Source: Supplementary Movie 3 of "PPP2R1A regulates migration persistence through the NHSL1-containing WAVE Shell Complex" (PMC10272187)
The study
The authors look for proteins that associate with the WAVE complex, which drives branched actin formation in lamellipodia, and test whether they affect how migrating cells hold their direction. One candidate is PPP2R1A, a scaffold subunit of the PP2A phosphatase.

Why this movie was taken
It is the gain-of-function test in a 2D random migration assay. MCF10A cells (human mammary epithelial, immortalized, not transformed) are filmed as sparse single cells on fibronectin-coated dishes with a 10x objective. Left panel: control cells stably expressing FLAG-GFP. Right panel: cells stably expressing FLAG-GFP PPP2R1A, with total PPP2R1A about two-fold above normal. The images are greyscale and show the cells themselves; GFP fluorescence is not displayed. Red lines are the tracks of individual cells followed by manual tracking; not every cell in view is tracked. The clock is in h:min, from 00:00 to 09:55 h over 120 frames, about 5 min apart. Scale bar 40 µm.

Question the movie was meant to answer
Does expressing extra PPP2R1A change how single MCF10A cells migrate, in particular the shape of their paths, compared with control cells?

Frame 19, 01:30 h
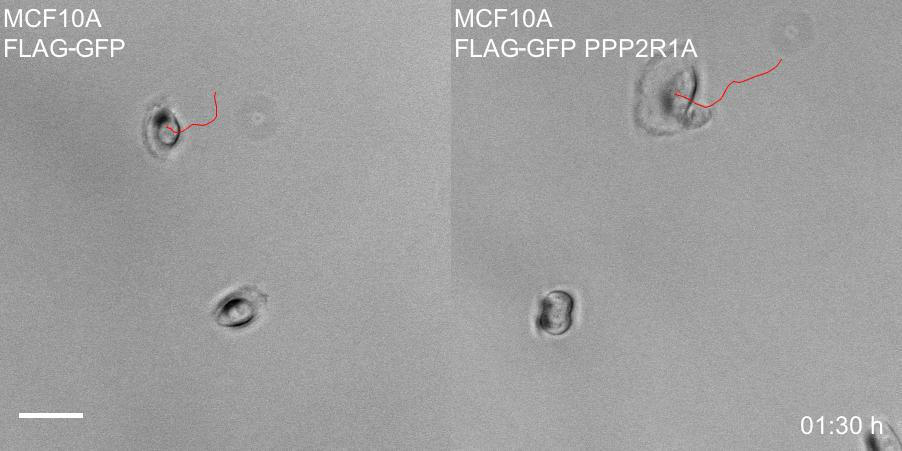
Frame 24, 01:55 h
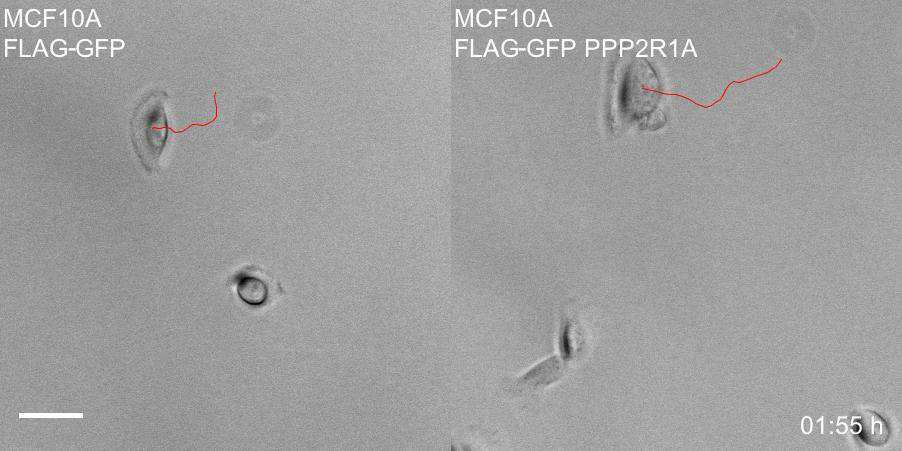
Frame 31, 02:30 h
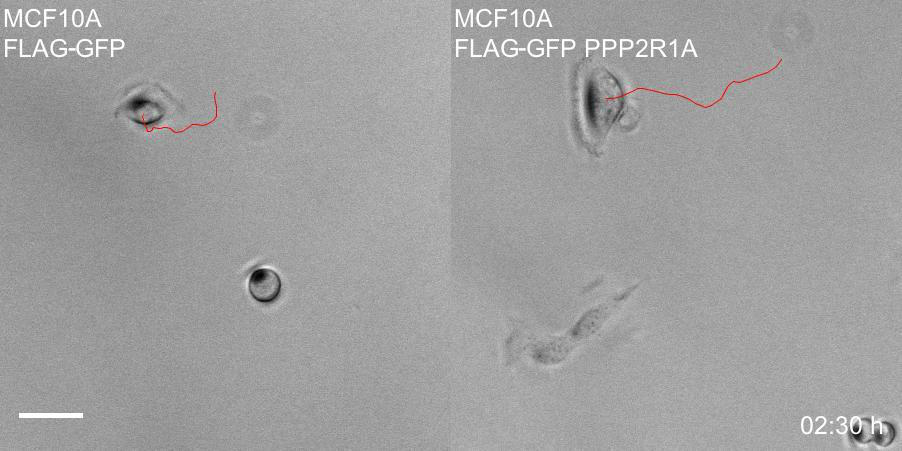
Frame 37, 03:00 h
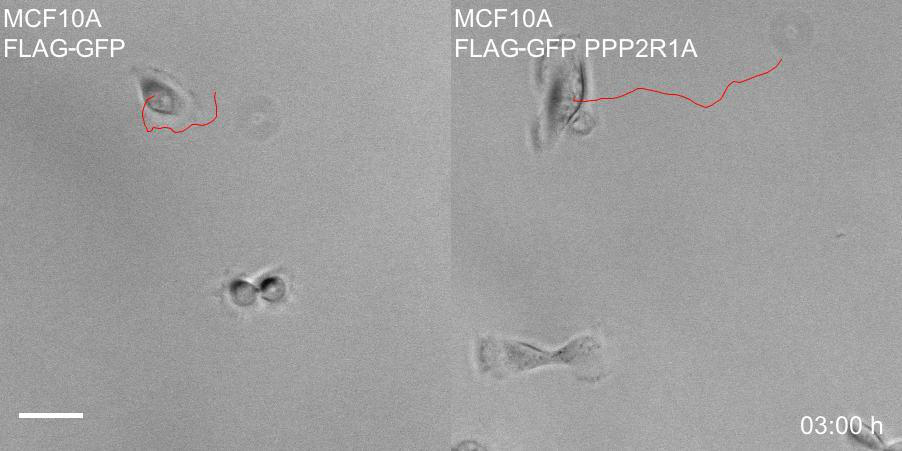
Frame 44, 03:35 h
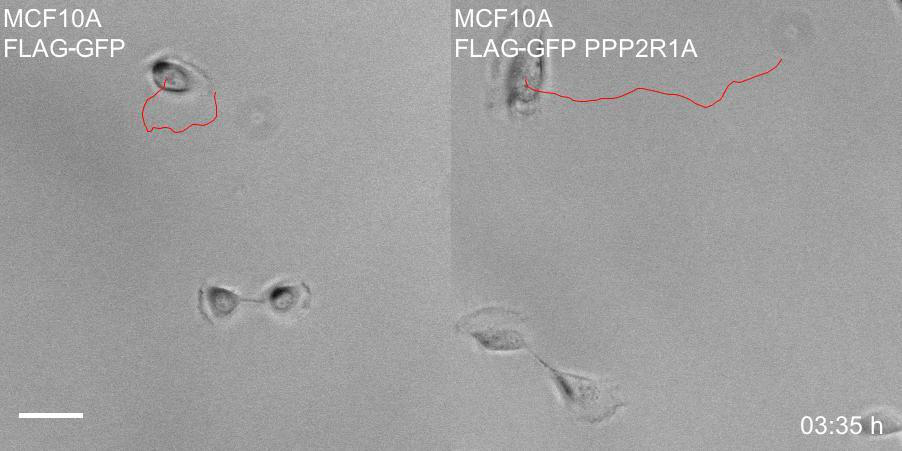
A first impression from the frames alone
PPP2R1A daughters seem to flatten and resume protrusion sooner after cleavage than control daughters, with no obvious change in rounded time. Frames: the 08:35 PPP2R1A pair goes from two refractile spheres to flat cells by 08:45. The 01:30 pair is flat with opposed margins by 01:55, and an 08:10 edge daughter is spreading by 08:25. The first control pair is still mostly round at 03:05, about 25-30 min after cleavage, and thick at 03:20; the second is round at 04:45 and resumes protrusion by about 05:00. Sphere-to-cleavage time looks similar in both lines, roughly 25 min. Established: PPP2R1A scaffolds PP2A holoenzymes, including those that reverse Cdk1 phosphorylation at mitotic exit, and respreading needs Rac-Arp2/3. Inference: doubling the scaffold could speed mitotic exit or restart of WAVE-driven protrusion, a phenotype the migration assay does not score. Only two control divisions are fully visible, and the PPP2R1A cells were flatter from the start.

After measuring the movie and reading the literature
No clear evidence that daughters re-flatten sooner
After dividing, cells with extra PPP2R1A became thinner than control cells in this movie, but they did not lose their round shape any sooner (6 of 8 daughters within 10 minutes against 3 of 4 controls), and too few divisions are visible to link the thinner look to PPP2R1A.

The tests this claim needs cannot be run here: many timed divisions per line, an anaphase marker, and mutants of PPP2R1A. Two divisions per line are whole, and no matched divisions turned up in the frames viewed of five other movies.

Cells round up to divide, then daughters flatten and crawl. The first reader thought MCF10A daughters with extra PPP2R1A do so sooner. What is seen is that they look thinner afterwards. What is not seen is an earlier start. By 10 minutes after furrowing or cleavage, 6 of 8 PPP2R1A daughters and 3 of 4 control daughters had lost the dark rim of a sphere; by 15 minutes all 4 controls had, while one PPP2R1A daughter of the lower cell was still round. A dark-ridge count shows the lower PPP2R1A pair fading slowest early on. The control pair called 'mostly round' at 03:05 already carries lamellae around a compact body.

The nearest study, of Ras in MCF10A cells, divides pair area by metaphase area 10 minutes after anaphase. That ratio here is 1.13 and 1.29 for PPP2R1A, 1.26 and 1.16 for control; at 20 minutes, 1.22 and 1.29 against 1.33 and 1.22. My clock starts slightly later than theirs, and my mask misses thin lamellae.

Some measurements favour the first reader. Optical contrast, a rough thickness proxy, is lower in both PPP2R1A pairs than both control pairs at 10, 30 and 40 minutes (at 30: 19.1 and 18.9 against 26.9 and 26.5), though not at 20. The pairs are slightly longer at 20 minutes (65 and 63 against 58 and 56 µm). Lamellae may appear one frame earlier. The PPP2R1A panel as a whole is also lower in contrast (18.9 against 26.3), which suggests flatter cells in general, but that figure includes daughters and rounded cells, and the four mothers do not split by line (21.9, 23.7 against 31.8, 21.3). A pre-existing difference is therefore plausible, not proven.

The source paper's Fig. 1e shows only blot, tracks and persistence; its text links PPP2R1A loss to reduced spreading, and keyword searches of the supplements found nothing on division.

Conclusion: thinner daughters in two pairs are seen; an earlier loss of rounding is not. Faster mitotic exit has no support, a later spreading effect remains possible, and cause and mechanism are untested.

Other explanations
1. Thinner daughters as a true post-mitotic PPP2R1A effect on spreading, after an equal onset. For: contrast split 2 of 2 vs 2 of 2; 08:35 pair flat by +10; lengths slightly ahead at +20. Against: no pair/sphere area lead; n = 2. About 18%.
2. Faster restart of WAVE/Arp2/3 protrusion. For: first lamellae perhaps one frame earlier. Against: control lamellae by +10 to +20; rim loss equal. Untested molecularly. About 10%.
3. Faster mitotic exit through PP2A-B55, an established exit phosphatase (abstract). Against: no earlier loss of rounding; endogenous PPP2R1A falls as tagged protein rises. No mitotic marker. About 3%.
4. Tilted division axis: in the lower PPP2R1A pair one daughter flattens while the other stays round (f21-22), as in tilted MCF10A divisions (PMC7614879). It explains within-pair asymmetry, not a line difference. Remaining 4% with other causes.

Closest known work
PMC7614879 (opened) is nearest: same cell type (MCF10A), bright-field, same ratio of pair area to metaphase area. HRasV12 speeds post-mitotic respreading within 10 min of anaphase and makes it asymmetric; it is mostly complete by 20 min. Differs: Ras-ERK, many divisions. What would be new is only a PPP2R1A effect, which is not established here.
PMC10272187 (opened): interphase spreading and persistence only.
PMC4749544, PMC3879168 (abstracts only): PP2A-B55 in mitotic exit.
PMC6796858 (abstract only): branched actin and G1 length. PMC7407199 (abstract only): WAVE complex loss and spreading.

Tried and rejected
First area masks were contaminated by halos, red track and neighbours; replaced by background-subtracted, eroded masks. Lower-pair lengths at +25 to +45 and 08:35-pair areas at +45 to +60 min discarded (neighbours touch); the same contamination may affect lower-pair contrast at +25 to +45. My earlier idea that daughters simply return to their line's interphase flatness was weakened on checking: the mothers do not split by line. The KO + WT 'pair' in Movie 12 is two cells meeting; Movie 9 pairs are approaching cells; no division seen in sampled frames of the Movie 12 MCF10A panel. Not run: blinded scoring, a mask tested against hand-drawn outlines, a chromatin clock.

